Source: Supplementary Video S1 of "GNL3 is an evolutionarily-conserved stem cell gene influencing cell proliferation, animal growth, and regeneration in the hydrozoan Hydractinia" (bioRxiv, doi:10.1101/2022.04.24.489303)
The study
The authors study the gene GNL3, the invertebrate relative of vertebrate Nucleostemin, in the colonial marine hydrozoan Hydractinia symbiolongicarpus. They disrupt it with CRISPR/Cas9 by injecting Cas9 protein plus three guide RNAs into eggs, and raise the animals into adult colonies. Controls are injected with Cas9 alone.

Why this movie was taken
To examine mature sperm spawned by male colonies after light stimulation. Left panel: sperm from a Cas9-only control colony. Right panel: sperm from GNL3 knockout colony 6.K2B, a mosaic mutant that still carries some normal GNL3 sequence. The control colony is age-matched. The panels carry no genotype labels; the sides come from the caption. Transmitted-light microscopy with a high-speed camera; no fluorescent marker is described. All sperm was collected within 5 min of spawning and recorded for 3 min; the printed clock, apparently minutes:seconds, runs from 00:00 to 02:59. The video was assembled at 8 frames per second. No scale is given.

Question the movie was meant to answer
How do sperm from the two colonies move, and does their movement differ?

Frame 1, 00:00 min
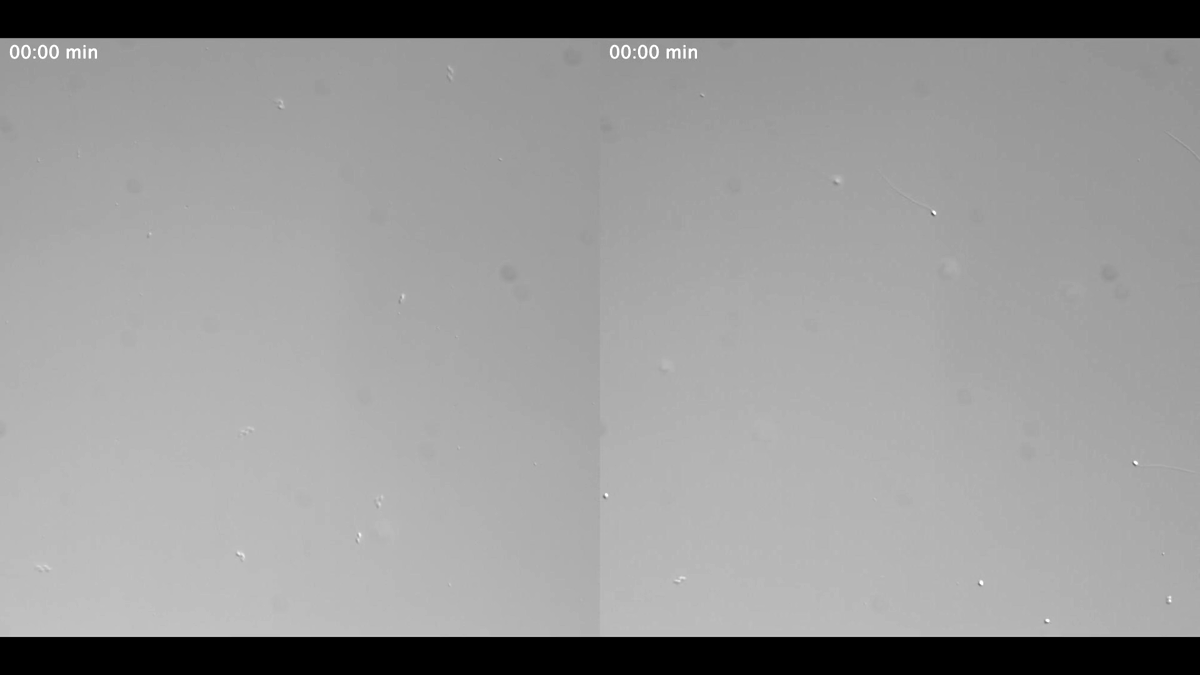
Each cell here is a mature *Hydractinia* sperm, with a small head carrying the nucleus and a single long flagellum. In this genus sperm chromatin is silenced and stabilised by special histones but only moderately compacted (PMC9903204). In a coral whose sperm were sectioned, two to four mitochondria ring the base of the head behind the nucleus (PMC10394420); they probably supply ATP to the dynein motors that slide the axonemal microtubules, bend the tail and drive the cell toward an egg. Sperm arise from the i-cell-derived germline in the male sexual polyps and are shed after a light cue. GNL3 belongs to a family of nucleolar GTPases; in *C. elegans* its relative is needed for germline stem cells to divide (PMC2515194). Since mature sperm no longer divide, any motility defect would probably reflect faulty sperm production upstream rather than a direct role in beating, though a direct role cannot be excluded. Because the knockout colony is mosaic, its sperm may also be a genetic mixture.

The two samples already look different. Most control heads are doubled or smeared and their tails are invisible, as expected if cells moved and flagella beat while the image was captured. Several knockout sperm instead have single, crisp heads, and at least two show a smoothly curved, extended flagellum, so these cells do form tails but are probably still or beating weakly. One knockout head near the bottom is doubled like the controls, hinting at some motile cells. One frame cannot establish movement; the following frames must test this.

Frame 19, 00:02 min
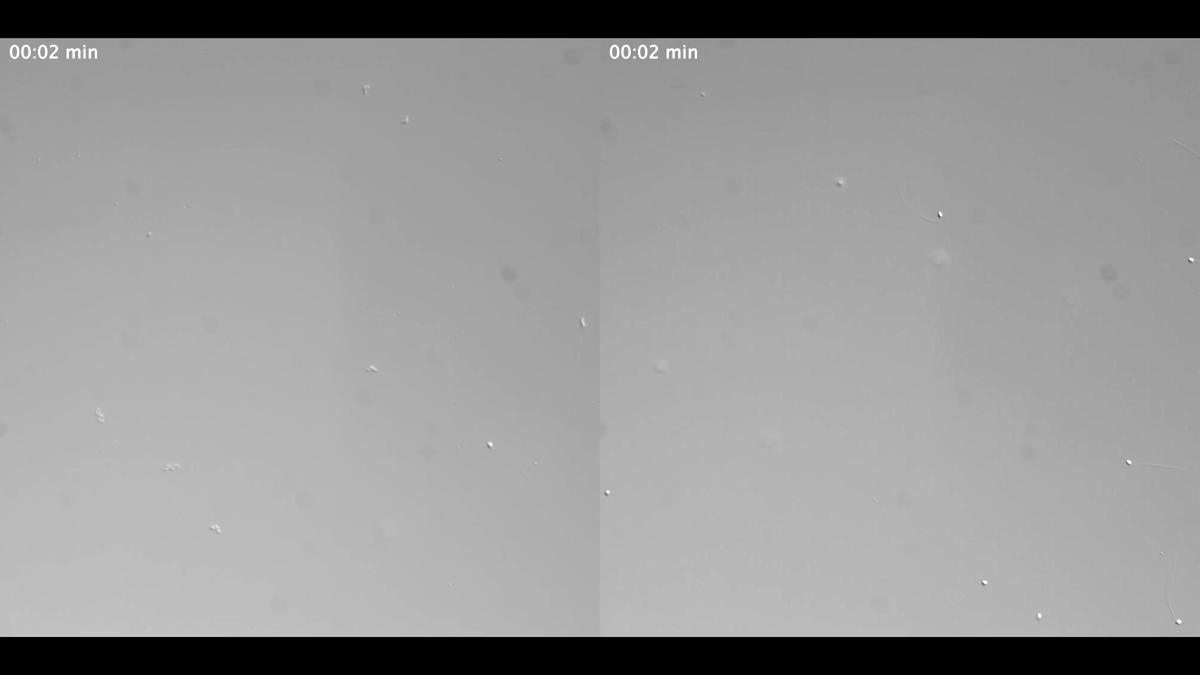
The control sperm are swimming actively, whereas most knockout sperm stay almost in place. Within two seconds the control heads are completely redistributed, too fast to match individuals between frames, so their flagella are generating strong, sustained thrust. This supports the earlier reading of doubled heads as moving cells. A few control heads look single and sharp, one briefly with a trailing tail before leaving that spot, probably a short pause or slowing.

At least five knockout heads shift by only a few head widths or less, and in different directions, so a uniform fluid flow does not explain it. The upper sperm's flagellum goes from nearly straight to hooked while its head barely advances. That could be a weak or slow beat, or passive bending; either way it produces little propulsion. The doubled knockout sperm did swim, crossing the field and exiting at the side. The sample is therefore mixed, as mosaicism could produce, though the genotype of each cell is unknown.

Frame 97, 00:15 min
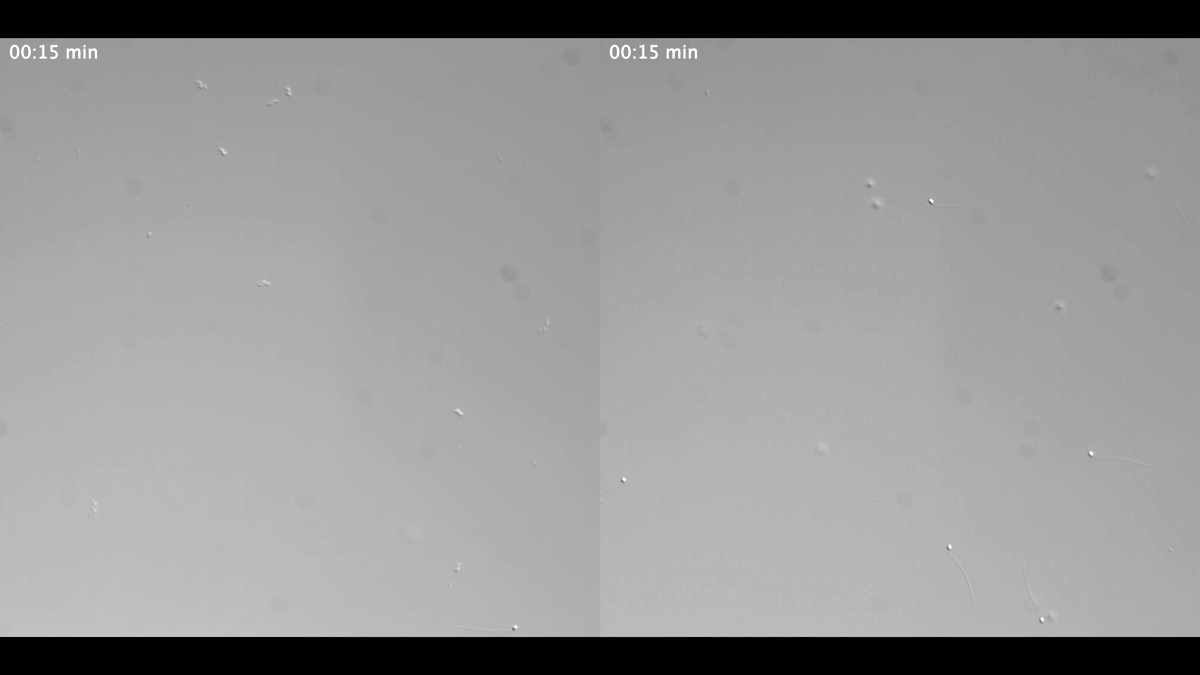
The control sperm keep swimming for the whole interval and are redistributed in every view. A few briefly show a sharp head and a straight, visible tail, as one near the bottom does now. The two seen earlier had left those spots about two seconds later, so these are probably short pauses in beating, which would leave the axoneme intact.

Most knockout sperm can instead be followed individually over 13 seconds and travel only short distances. The lower-right cell creeps head first with its tail held in nearly the same gentle curve, showing no clear propulsive wave. The upper cell's tail swings to the opposite side within about four seconds, then turns slowly while its head barely moves; a weak beat or passive tumbling could do this. Cells at the two sides drift inward, some changing focus, so slow, non-uniform currents may contribute more than I allowed earlier. A doubled knockout head appears and disappears at lower left, again suggesting a motile minority.

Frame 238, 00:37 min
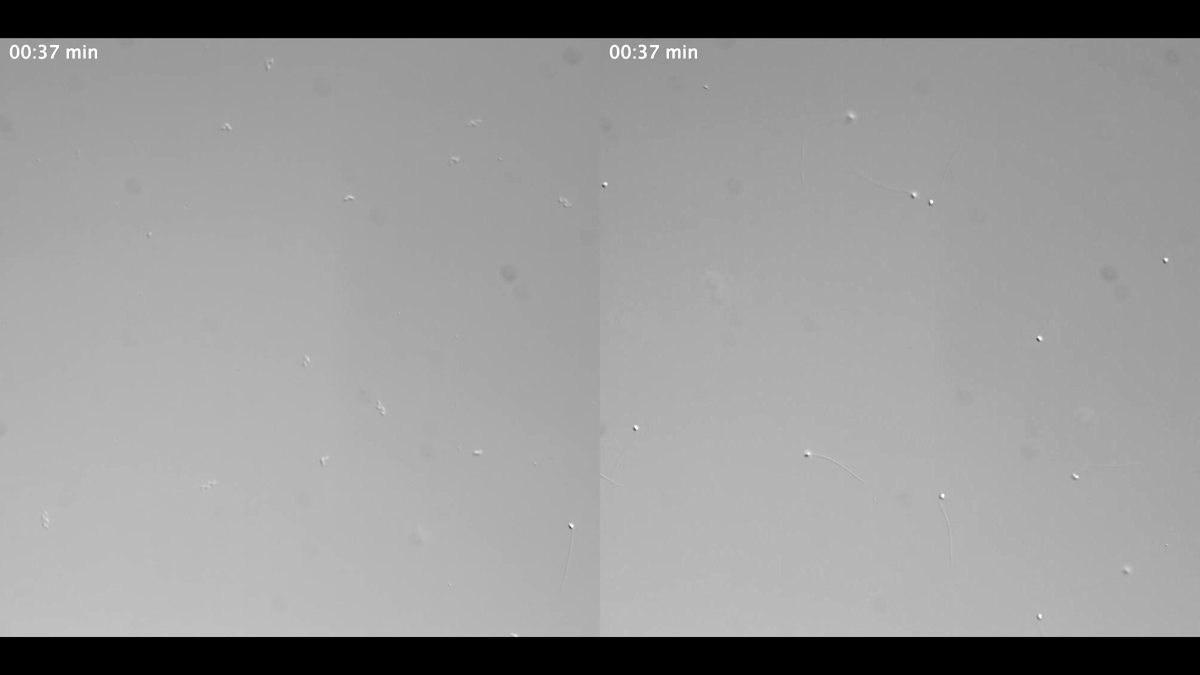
Control sperm remain vigorous swimmers, but one does not: near the right side of the control field, a single crisp head with an extended tail holds the same position from about 00:17 to 00:37. My "short pauses" reading therefore does not cover every control cell; this one has stopped for longer, or its head has stuck to the glass.

Most knockout sperm still travel slowly, but their flagella are not inert. Two neighbours in the upper field creep apart, each head first with its tail trailing, which a shared current would not easily produce. The left one covers about two tail lengths between 00:15 and 00:33, then makes a head-led U-turn: from 00:34 its head swings back alongside the tail, and by 00:37 the head points the other way while the flagellum still follows through a wide bend. A second cell at lower left reverses in the same way between 00:35 and 00:37. Dynein can therefore bend these axonemes strongly, at least in isolated episodes; what is missing in most cells is the sustained wave that gives speed. The left neighbour also sharpened from a blur before it crept away, so cells are moving into the focal plane. Knockout heads that stay fixed while others move may be attached. Brief doubled heads near the lower-left edge still indicate a faster minority.

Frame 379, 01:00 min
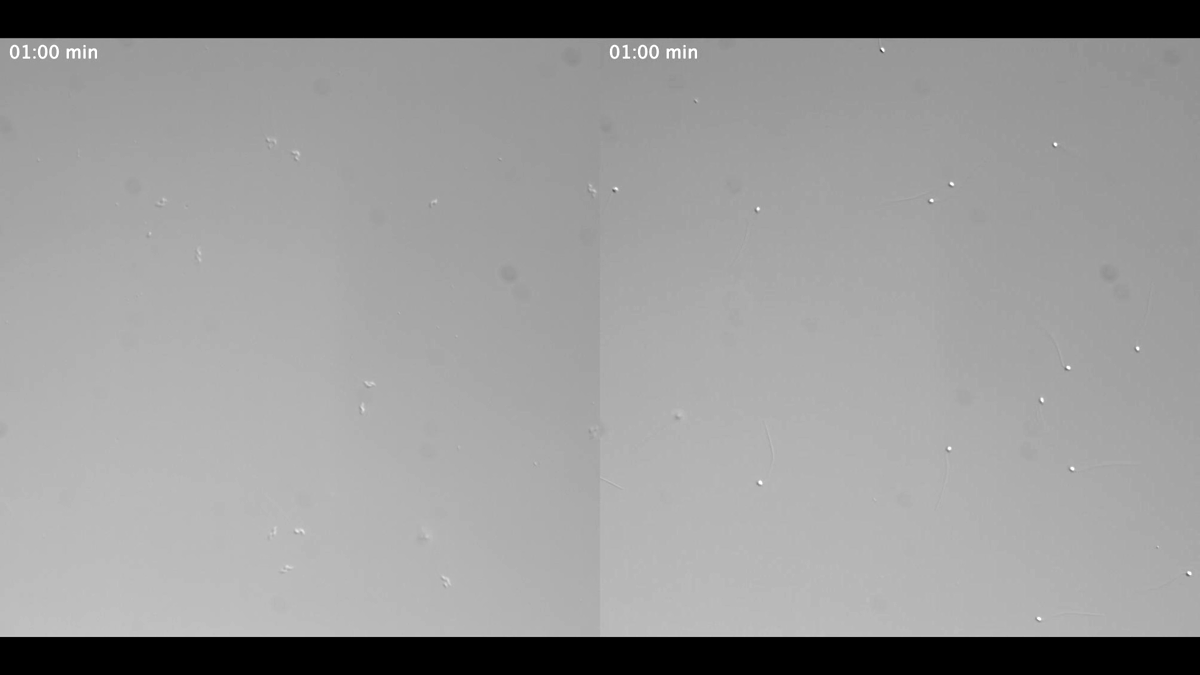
Slow self-propulsion now looks real in several knockout sperm, although it remains far weaker than control swimming. Three cells advance with the tail trailing, but in different directions: one near the centre and one in the upper left creep one way, while a cell on the right creeps roughly the opposite way. A shared current would not easily do this. The right-hand flagellum changes from nearly straight to hooked to a long curve. The lower-left cell makes a U-turn between 00:55 and 00:59, its head bending back beside the tail and smearing briefly as it moves, so a quiet cell can produce a short, strong bend.

The two upper neighbours show the same contrast. The mobile one reaches the stationary one by 00:48, presses against it, then between 00:50 and 00:52 swings its head around and past it and creeps on with its own tail still trailing. The stationary cell stays put but also bends its tail as the other passes, so its head is probably attached while its axoneme still works. A knockout head near the bottom stays fixed, so is probably attached too. Another cell on the right sharpens from a blur over several seconds, so some cells enter the slow population by arriving in focus. One doubled head at 00:45 again indicates a faster cell.

Control sperm keep swimming rapidly. The stationary control cell had left its spot by 00:41, and another held still from 00:46 to 00:51 before moving off, so arrest or adhesion can be temporary.

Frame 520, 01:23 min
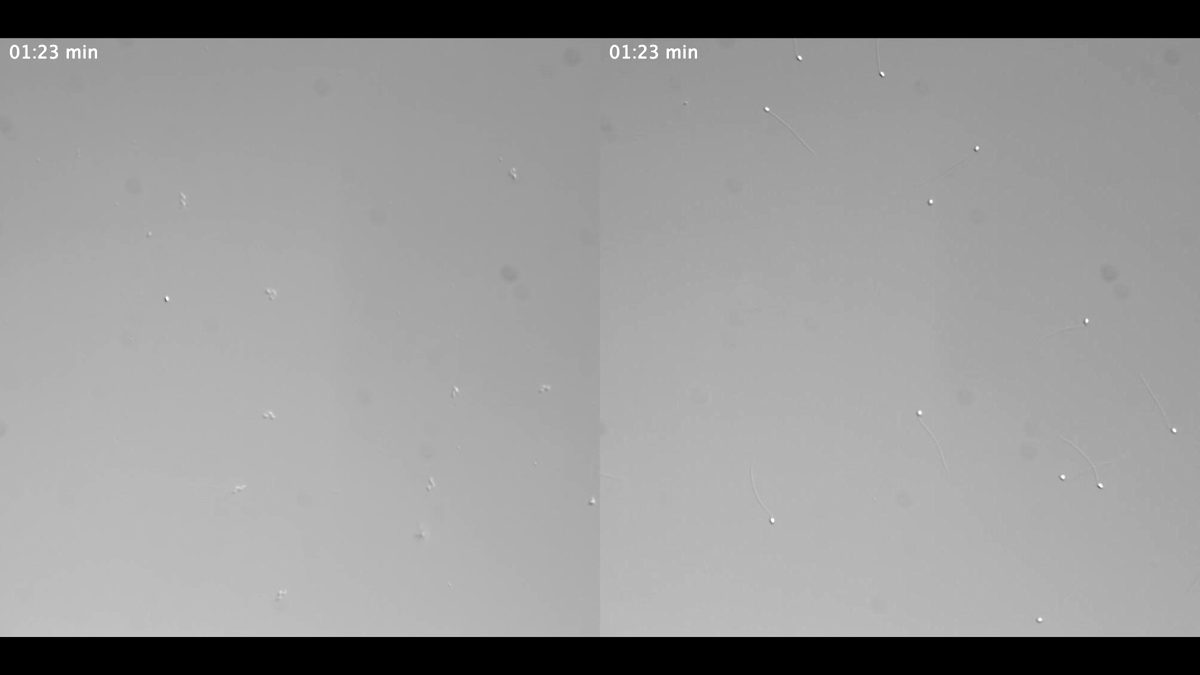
Knockout sperm still generate weak thrust, and for some of them the limitation seems to be holding a course as well as speed. The upper-left cell creeps one way for about 15 s, then turns and roughly doubles its pace, tail trailing, so its axoneme can probably shift to a stronger beat. The lower-left cell advances, doubles back and loops round, ending close to where it began; its head smears briefly during the sharpest turns, at 01:02 and 01:06, then it settles to a creep. On the right, one sperm keeps a steady head-first path, while two others come together and cross. Upper-left cells move opposite to those entering at the top, which again argues against one shared current. The fixed head near the bottom and one of the upper neighbours stay put, probably stuck to the glass. Fast knockout swimmers are rare here: doubled heads flash near the lower-left edge at 01:14 and 01:21 and are gone within half a second.

Most control sperm still redistribute between views, but one crisp-headed cell can be followed for about 17 s. It does not creep evenly: it darts, halts for about four seconds around 01:13–01:17, then hops on. Slow or halted cells are therefore not unique to the knockout; the difference lies in how many cells show it.

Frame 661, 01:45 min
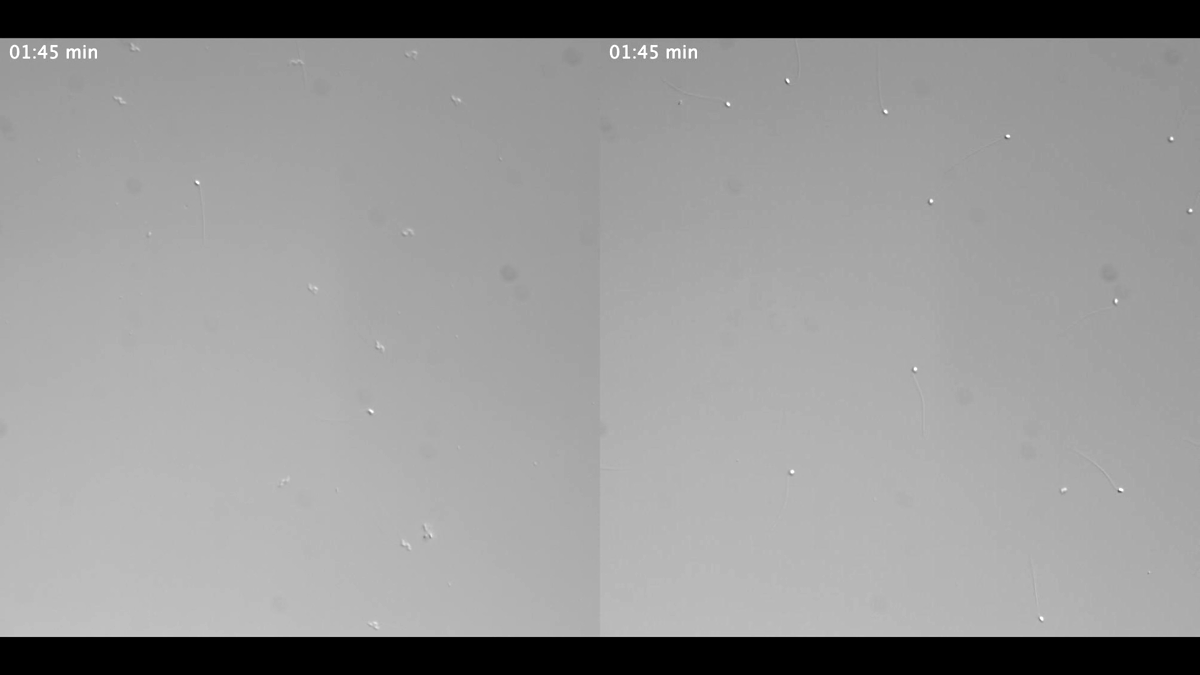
Flagellar activity and forward swimming can now be separated. One control sperm near the bottom has hung in the same place as a blur since about 00:45; in this interval it sharpens into focus and its head proves to be doubled and stays so. It is probably tethered and shaking under a vigorous beat, so a doubled head shows rapid motion, not necessarily travel. The stationary knockout heads stay mostly crisp, and the bottom one shows an extended tail, so attachment alone does not explain their quiet flagella.

The slow control cell works in stops and starts. It barely moves until about 01:33, hops forward over the next eight seconds, halts at 01:41–01:43 with its tail extended, then swims off. Its axoneme was therefore paused rather than damaged. Other crisp control heads hold still for four or five seconds and leave, while most keep redistributing.

Knockout sperm mostly still creep: the central cell takes 22 s to advance about half a tail length. The lower-left cell creeps at a similar pace, tail trailing, until 01:37, then makes a U-turn led by its head: the head bends back beside the tail at 01:38 and by 01:42 lies about a tail length away with the tail trailing behind it. It then returns to a slow creep, consistent with an isolated strong bend without sustained beating. A doubled head at lower left at 01:26 again suggests a motile minority.

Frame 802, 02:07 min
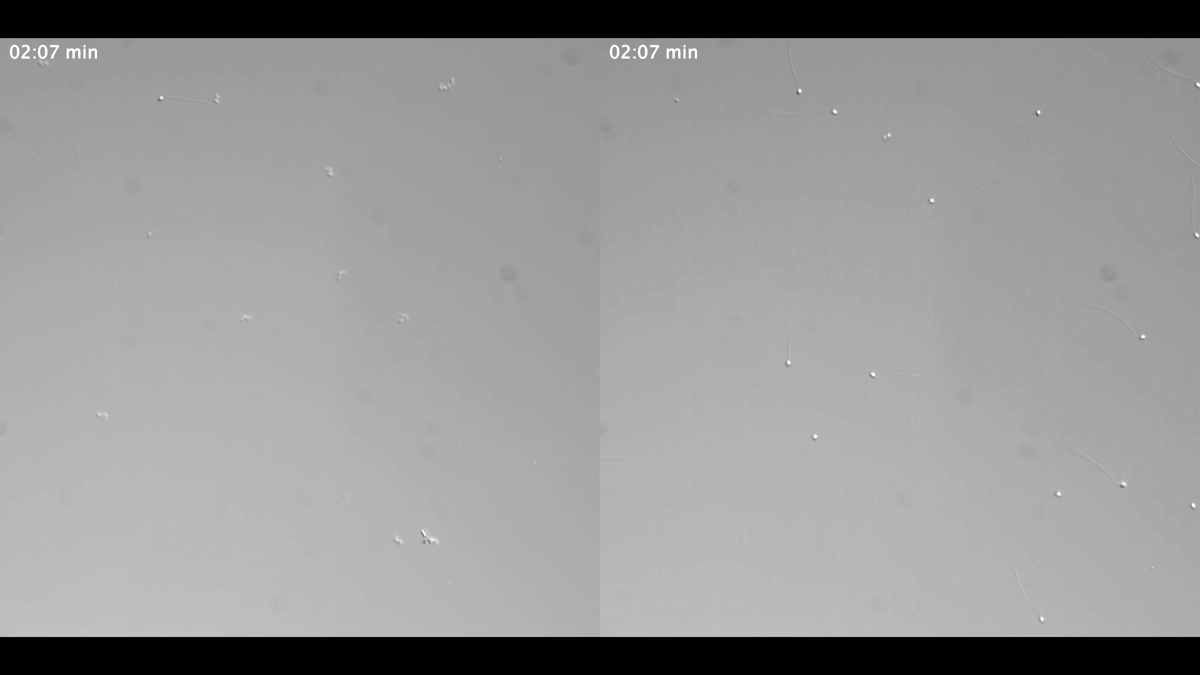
Knockout flagella can produce steady, directed movement, but at a very low rate. One upper-left sperm keeps a single course, tail trailing, and passes a neighbour that barely moves, yet covers only about one and a half tail lengths in 22 s. The lower-left cell now creeps continuously. The central cell makes a tight turn at 01:57–01:58, its head bending round beside the tail onto a new heading, then resumes creeping, again suggesting occasional strong bends on a weak beat.

Not every cell joining the slow group has swum in and slowed. A left-centre sperm appears as a dim blur at 01:46, sharpens gradually in almost the same place until about 01:53 and then sits with a short tail visible, so it came into the focal plane, perhaps by settling. By 02:07 it has swung its tail round and moved off, so it is not inert. Some stationary heads are probably attached.

Most control sperm still redistribute, and the tethered one keeps shaking. The control that had been stopping and starting now swims in wide curves, tail trailing, covering a tail length in roughly two to two and a half seconds, more than ten times the usual knockout creep. It pauses briefly around 02:02. Recovery to sustained swimming after a halt, as in this cell, is what the creeping knockout sperm do not show.

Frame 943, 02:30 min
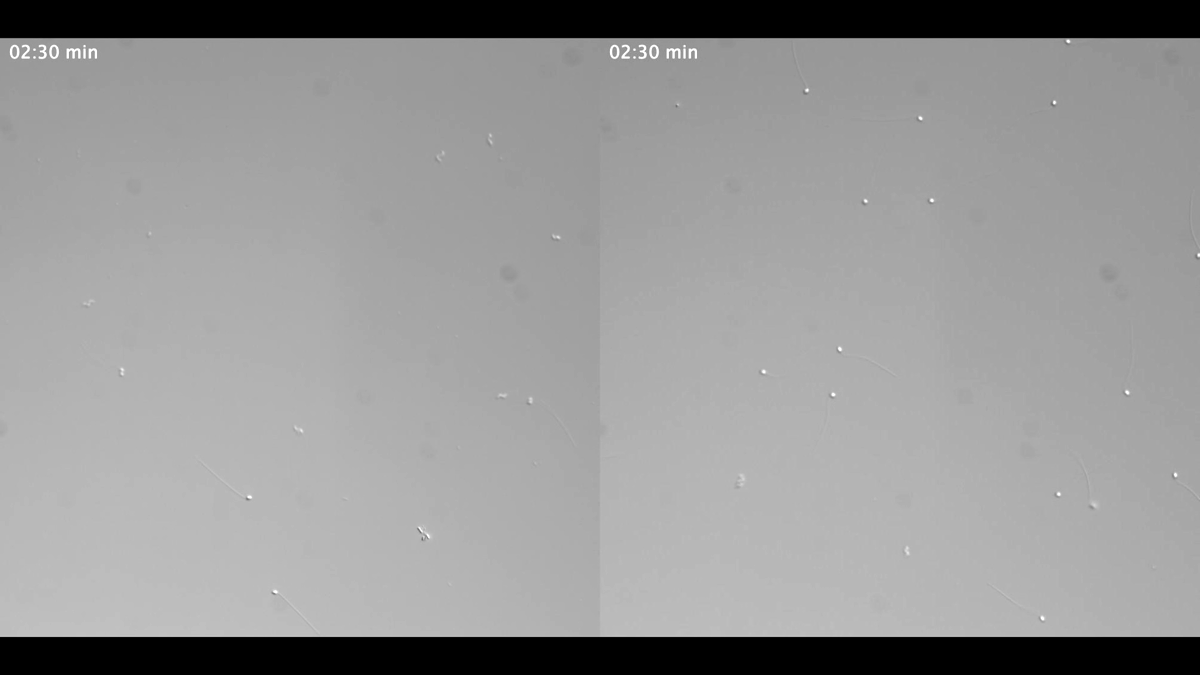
Knockout sperm move by occasional kicks and turns added to a weak creep. One upper sperm had almost stopped, head crisp and tail straight behind; at 02:07 its head doubles for a single moment and jumps forward, and afterwards it travels several times faster for about six seconds before slowing toward its earlier creep. A brief power stroke therefore restarted it. A left-centre sperm turns without such a kick: from 02:22 its head bends away from its tail, it slowly comes round to a new heading, and by 02:30 it is moving off faster. The smeared cell beside it at 02:23 is a different sperm that swims past. Intermittent dynein activation or a limited energy supply could explain the isolated kicks, but the movie cannot separate them. Nearby sperm creep steadily in different directions, and three heads stay fixed, probably attached.

Fast knockout swimmers are now clearly more frequent. Earlier they flashed by mainly near the lower-left edge; since about 02:05 they cross much of the field, two are present now, and roughly one is visible at any moment against about eight in the control. Fresh cells swimming in could explain this as well as any recovery.

Most control sperm still redistribute, and the tethered one keeps shaking. The trackable control halts around 02:11–02:14 and again at 02:17–02:20, but each time swims on along its curve.

